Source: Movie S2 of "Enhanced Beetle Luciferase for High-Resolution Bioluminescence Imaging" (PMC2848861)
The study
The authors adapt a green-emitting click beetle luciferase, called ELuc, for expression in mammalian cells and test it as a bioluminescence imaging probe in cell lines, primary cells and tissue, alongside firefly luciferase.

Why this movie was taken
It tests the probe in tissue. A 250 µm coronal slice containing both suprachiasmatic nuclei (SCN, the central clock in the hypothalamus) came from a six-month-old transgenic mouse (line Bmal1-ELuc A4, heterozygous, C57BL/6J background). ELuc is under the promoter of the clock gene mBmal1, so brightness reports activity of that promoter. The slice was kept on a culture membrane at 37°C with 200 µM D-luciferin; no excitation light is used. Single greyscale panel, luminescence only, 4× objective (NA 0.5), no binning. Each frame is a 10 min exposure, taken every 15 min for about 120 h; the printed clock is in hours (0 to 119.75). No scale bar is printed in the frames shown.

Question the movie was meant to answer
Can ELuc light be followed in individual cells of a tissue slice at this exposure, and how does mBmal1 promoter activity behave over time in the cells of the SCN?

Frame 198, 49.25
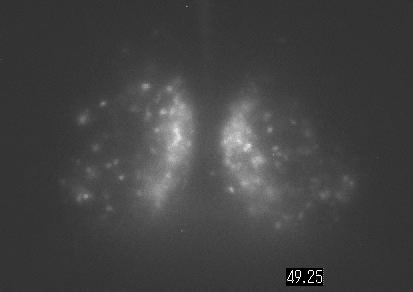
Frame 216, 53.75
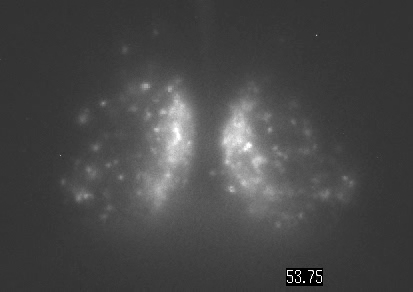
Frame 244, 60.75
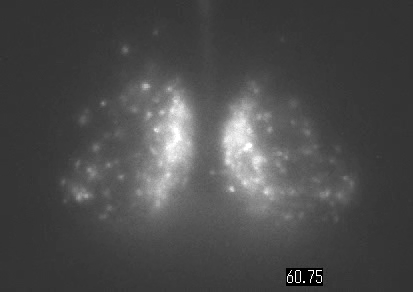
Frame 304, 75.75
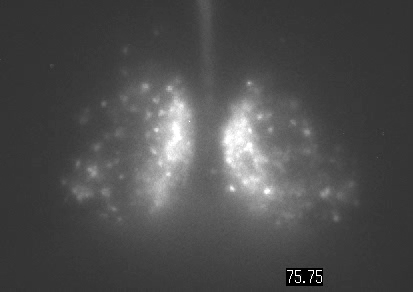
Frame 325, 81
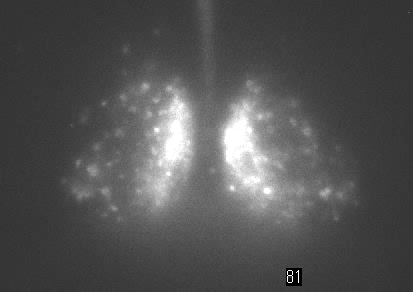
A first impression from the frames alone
Midline tissue switches on the Bmal1 reporter in daily bursts that lag the SCN. Frames: the band is very faint until about 58 h, then brightens strongly. By the notes it gains fastest near 64, 88 and 112 h, each time as the nuclei pass their peak and dim. Light scattered from the SCN should fall when the nuclei fall, so it cannot be the main source. Inference: ependymal cells or tanycytes may have their own late-phased rhythm, or respond to an SCN output with a delay. Known: ependyma carries a PER2::LUC rhythm in other hypothalamic slices (PMC2745382). A glial response to slicing could explain the slow emergence, but explains the daily bursts less well.

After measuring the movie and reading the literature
Third-ventricle wall brightens in late-phased daily steps
In one cultured mouse brain slice, a strip along the third ventricle slowly turned on a clock-gene reporter, climbing in three daily steps that ran roughly ten to twelve hours behind the neighbouring master clock and never dimming in between.

What is missing comes first. This is one slice and three steps. No replicate, SCN-free explant, constitutive reporter or cell marker is available, and neither of the two other movies contains a ventricle. The one check for a true oscillation that the movie allows came out against it: after 56 h the band never falls.

The strip itself is real. A narrow midline band dorsal to both nuclei lies where the bright-field overlay labels the third ventricle. It is faint for two days, then climbs from 9.5 grey levels at 56 h to 85 at 119 h without saturating.

It climbs in daily steps: 3 of 3 after 56 h, fastest at 63.5, 88.25 and 113.0 h, found in eight of eight strips. The SCN is brightest at 61.75, 85 and 107.25 h, as the first reader said. Comparing rates with rates shows a larger delay, about 11 h overall. It is not fixed: 9.5, 11.5 and 12.5 h by cycle.

Scattered SCN light does not explain it. Late phase is found in 1,243 of 1,331 measurable band pixels but 19 of 98,181 elsewhere. Four of four off-midline patches rise mainly at the SCN's times, though three carry small later peaks that may be glare from the band. None of six synthetic mixtures gave both the lag and the correlation. Position and width are stable after 56 h. Smooth random curves matched this well in 1.9% of trials.

Cause is untested. A late-phased ependymal clock fits. So does a culture-induced rise that SCN output permits once a day, since relative growth peaks near the SCN's brightness peaks and nothing falls between steps. The sinusoid period, about 27 h, disagrees with the 24-25 h between bursts. A metabolic change local to the band has no control. Cell identity rests on position alone.

The paper does not report the band. Figures 2B and S5 show and plot 44 cells in and around the SCN, no circle lies on the band, and the image series stops at 56 h.

The nearest result is PMC2745382: ependymal PER2::LUC is rhythmic in 11 of 12 slices and appears after its neighbours' first peak. A rhythmic, late-appearing ventricle lining is therefore known. What remains is a Bmal1 reporter that climbs and does not fall, timed against a live SCN in the same slice. SCN-free slices beside intact ones, with a constitutive ELuc control and an ependymal stain, would decide.

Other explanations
1. Scattered or guided SCN light as main source: under 5%. Four of four off-midline dorsal patches rise mainly at the SCN's times; 0 of 6 synthetic mixtures (trend plus scatter at four gains, trend times SCN, SCN integral) reproduce both lag and correlation: gain 0.2 gives a long lag but r 0.06, the integral gives 8.5 h but r 0.22. In the gap between the nuclei scatter does dominate.

2. Culture- or injury-induced glial rise gated by SCN output: about 40%, not excluded. For: about nine-fold rise, no decline, relative growth near SCN peaks. Against: none measured.

3. Metabolic change (ATP, luciferin, oxygen) local to the band: about 15%; no control. A slice-wide change is unlikely as other tissue keeps SCN phase.

4. Movement, focus, ventricle opening: about 5%. Slow 3.5-4 px drift, no daily jumps seen; width 14-17 px.

5. Saturation or display scaling: under 3%.

6. Chance steps on a smooth rise: about 2-5%.

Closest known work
Nearest: PMC2745382 (opened). PER2::LUC in third-ventricle ependyma of mediobasal hypothalamic slices: rhythmic in 11 of 12, period 22.3 h, peak 30.4 h after cull, sustained about 3.6 days, generally appearing after the first peak of neighbouring nuclei, spreading as a wave. Same: ventricle lining, daily rhythm, late appearance. Left as new here: Bmal1 promoter reporter, a rising and never falling baseline, and timing against the SCN in the same slice, from one slice.

PMC5852131 (opened at passages): Bmal1-ELuc rhythms in choroid plexus; Bmal1 deletion in choroid plexus and ependyma alters behavioural period. No ependymal Bmal1-ELuc trace in the passages read.

PMC6170461 (term search only): no mention of ventricle, ependyma or glia in a Bmal1-ELuc SCN study.

PMC3084722 (passages): names ependyma as a rhythmic component, citing the earlier work.

Yasuo 2008 on ependymal clock genes: seen only as a reference title, not read.

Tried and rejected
SCN scatter (off-midline controls, synthetic mixtures, phase map); light guiding; flank-subtraction artefact (raw band gives the same times); saturation, scaling, drift, focus, widening; smooth-curve chance. Dorsoventral phase wave as in PMC2745382: no consistent order among strips; the front does reach further ventrally with time, but this may be thresholding against SCN glow. Regression of the band on SCN terms did not separate the models. True oscillation with falling phases: looked for, not found. One surrogate script failed and was rerun.

